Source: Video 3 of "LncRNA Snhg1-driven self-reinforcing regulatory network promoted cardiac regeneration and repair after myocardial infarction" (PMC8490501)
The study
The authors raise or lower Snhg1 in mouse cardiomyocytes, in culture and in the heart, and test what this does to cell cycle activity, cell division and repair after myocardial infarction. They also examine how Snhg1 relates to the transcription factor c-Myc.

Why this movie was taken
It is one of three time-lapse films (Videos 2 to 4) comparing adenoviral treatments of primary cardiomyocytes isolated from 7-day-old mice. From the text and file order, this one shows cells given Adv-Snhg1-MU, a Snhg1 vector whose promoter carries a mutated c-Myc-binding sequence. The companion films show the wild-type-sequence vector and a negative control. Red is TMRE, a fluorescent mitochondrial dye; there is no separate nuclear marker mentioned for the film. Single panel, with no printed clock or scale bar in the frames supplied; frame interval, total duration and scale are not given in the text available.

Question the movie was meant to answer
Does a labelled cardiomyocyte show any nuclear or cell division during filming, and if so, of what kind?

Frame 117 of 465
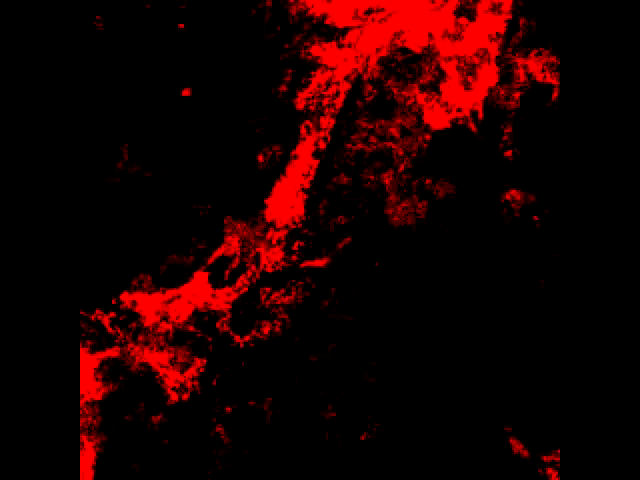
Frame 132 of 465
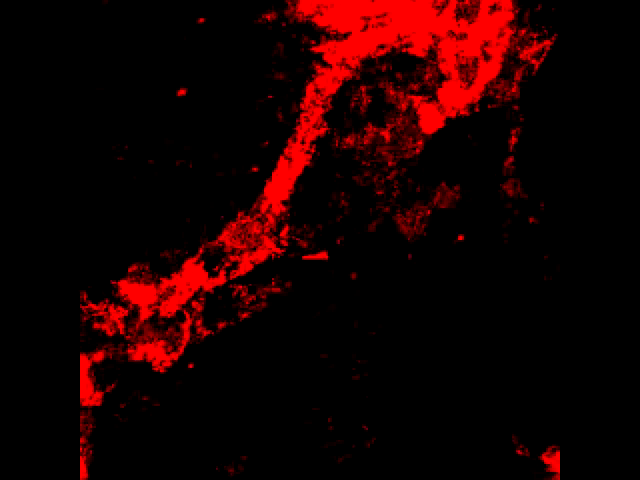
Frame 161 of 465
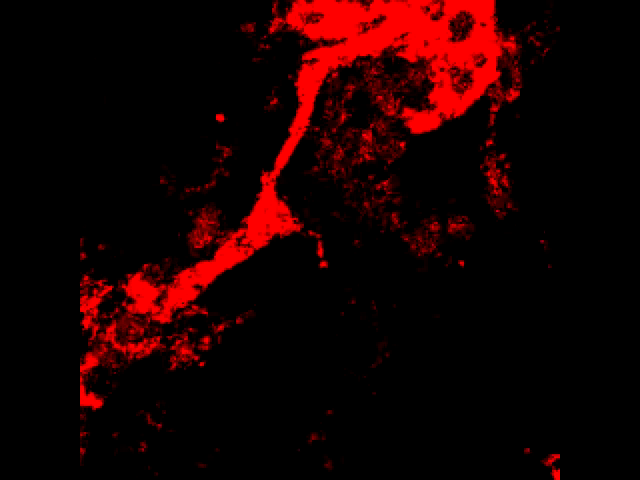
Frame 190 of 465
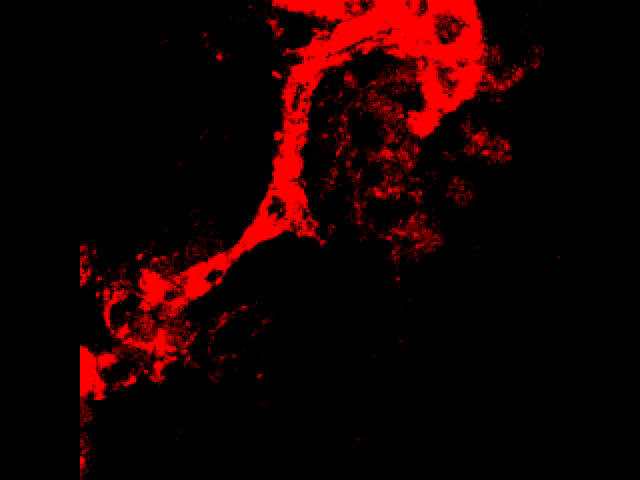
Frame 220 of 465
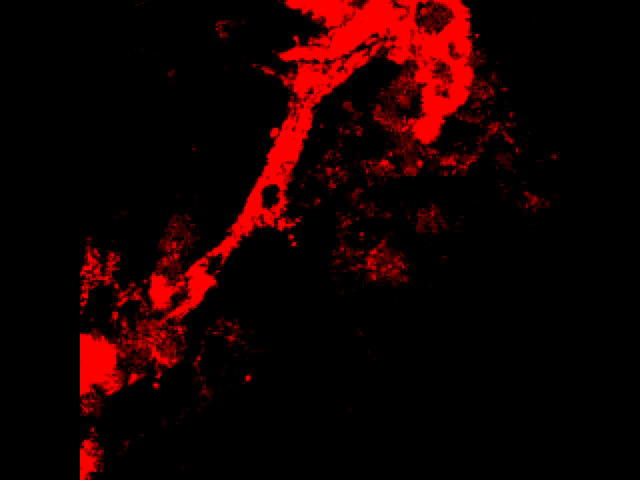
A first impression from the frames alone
One nuclear gap lost and two regained, with a transient waist, in a cell that never rounds up. Seen: a single TMRE-free gap is present in the strap until about frame 148. It is hidden under dense signal around 150-161. Two gaps then emerge on either side of that place, move apart and enlarge. A waist between them narrows near 177-182 and thickens again without parting. Known: postnatal mouse cardiomyocytes often become binucleate, and spread cardiomyocytes can divide their nuclei while attached. Inference: nuclear division with a regressed furrow, in a cell under strong axial tension. It is notable because the cell carries the mutant-promoter vector, but one cell cannot show a vector effect.

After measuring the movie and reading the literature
Heart cell's nucleus divides; cell pinches, then relaxes
In one stretched young mouse heart muscle cell, one nucleus-shaped gap was replaced by two, and the cell narrowed between them for hours and then thickened again as the gaps came back together, so it probably ended with two nuclei instead of dividing.

This is one cell in one film. There is no DNA or membrane marker, so whether both dark gaps hold chromatin, whether a border lies between them, and whether a contractile ring acted cannot be tested here. Tension and any vector effect are also untested.

The cell is a long heart muscle cell strung between neighbours. Mitochondria are red, so a nucleus shows as a dark gap. The first reader saw one gap vanish and two appear. That is correct. The film has about 268 distinct images, or nearly 45 h at the stated 10-min interval. The gap falls from 638 px at frame 143 to 238 at 148 and is gone there by 155, although it was already broken up by overlying mitochondria at 132-137. By 164-168 two small gaps flank the place, with a midpoint about 10 px from the old one, and both grow. Gaps in the neighbouring fan cell persist, so a focus or gain change is a poor explanation.

The two gaps part from 62 to 94 px, return to 50 px and end almost side by side. The cell between them thins from 21 to about 8 px and stays thin until about frame 246, some 7 h, later than the first reader said. It is 25-28 px wide by 287-309, though its bright core recovers only to 11-17 px. It never loses mitochondrial signal.

Nuclear division is the best reading (0.85). That the waist was a furrow that regressed is less sure (0.6): passive stretch, or two daughters pressed together, remain possible. Dark patches in the lower strap at frames 34-66 speak against a single starting nucleus; by eye they belong to dimmer cells beneath that slide away by about 75-84.

In other films, one cell in Video 1 and one in Video 2 go from one gap to two and then part. Video 4 shows nothing similar in sampled frames. None of the three repeats the relaxing waist.

The source paper already calls this film karyokinesis. It does not describe the waist. Its Figure 8G stills, matched by eye, come from about frames 220, 300 and 418, so the '1 h' panel already holds both gaps and the figure shows them coming together, not dividing. Figure S16, the only supplementary figure on the mutant, has no film.

Binucleation without separation is the usual fate of mouse cardiomyocytes after birth (established knowledge; PMC7575716). What is added is one time course and a caution about the figure.

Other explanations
1) Narrowing is passive stretch or migration, not a furrow (0.25, compatible with nuclear division). For: the strap had thin arms before; the waist lasts ~7 h, long for a furrow; the lower gap later sits at it. Against: it forms between the gaps as they part.
2) Full cytokinesis, daughters then pressed together (0.12). For: waist about 8 px for hours, no membrane marker. Against: it stays TMRE-positive and widens to 25-28 px with no dark boundary.
3) A pre-existing second nucleus was masked and came into view (0.08). For: saturation, single plane, other dark patches at frames 34-66. Against: both later gaps start tiny and symmetric about the lost one; from about 75-84 to 148 the strap shows one gap.
4) Second gap belongs to another cell above or below (0.05). Against: the lower dim cell's own gap is seen separately, near (185-194,300-309) at 143-168, while the new gaps lie in the bright strap.
5) Vacuoles or mitochondrial clearings (0.03). Against: nuclear-like size, persistence to the end.

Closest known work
Nearest opened: PMC8490501 (source). Same film and cell, called karyokinesis. Left as new: the timing of gap loss, the ~7 h waist and its relaxation, and that the printed stills postdate the event.
PMC7575716 (opened, passages): Aurora B reporter with time-lapse of neonatal cardiomyocytes; 77% of P7 labelled cells were 2 x 2n. Same outcome, no waist relaxation in the passages read.
PMC10077484 (opened, passages): Malat1 loss raises cardiomyocyte binucleation; no single-cell film in the passages read.
PMC5567176 and PMC3749163: abstracts only (postnatal binucleation; mitochondria at the furrow in HeLa cells).
PMC3658003 (Hesse 2012, anillin reporter): could not be opened.
From memory only: anillin and live-cell work by the Engel, Leone and Hesse groups on furrow ingression and failure in binucleating cardiomyocytes. If recalled correctly the mechanism is already known.

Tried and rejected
Global focus or gain change: fan-cell gaps persist. Splices: near-duplicates only, no jump at 146-170. Masking by the dim cell: it moves off while the gap is still absent. Early second nucleus: dark patches at 34-66 examined, assigned by eye to cells beneath. Waist from kymograph minimum alone: contaminated by the lower gap after about 215, re-measured between the gaps. Computed figure-to-frame match: files not in the sandbox. Not runnable: chromatin, border, ring, tension, vector effect.

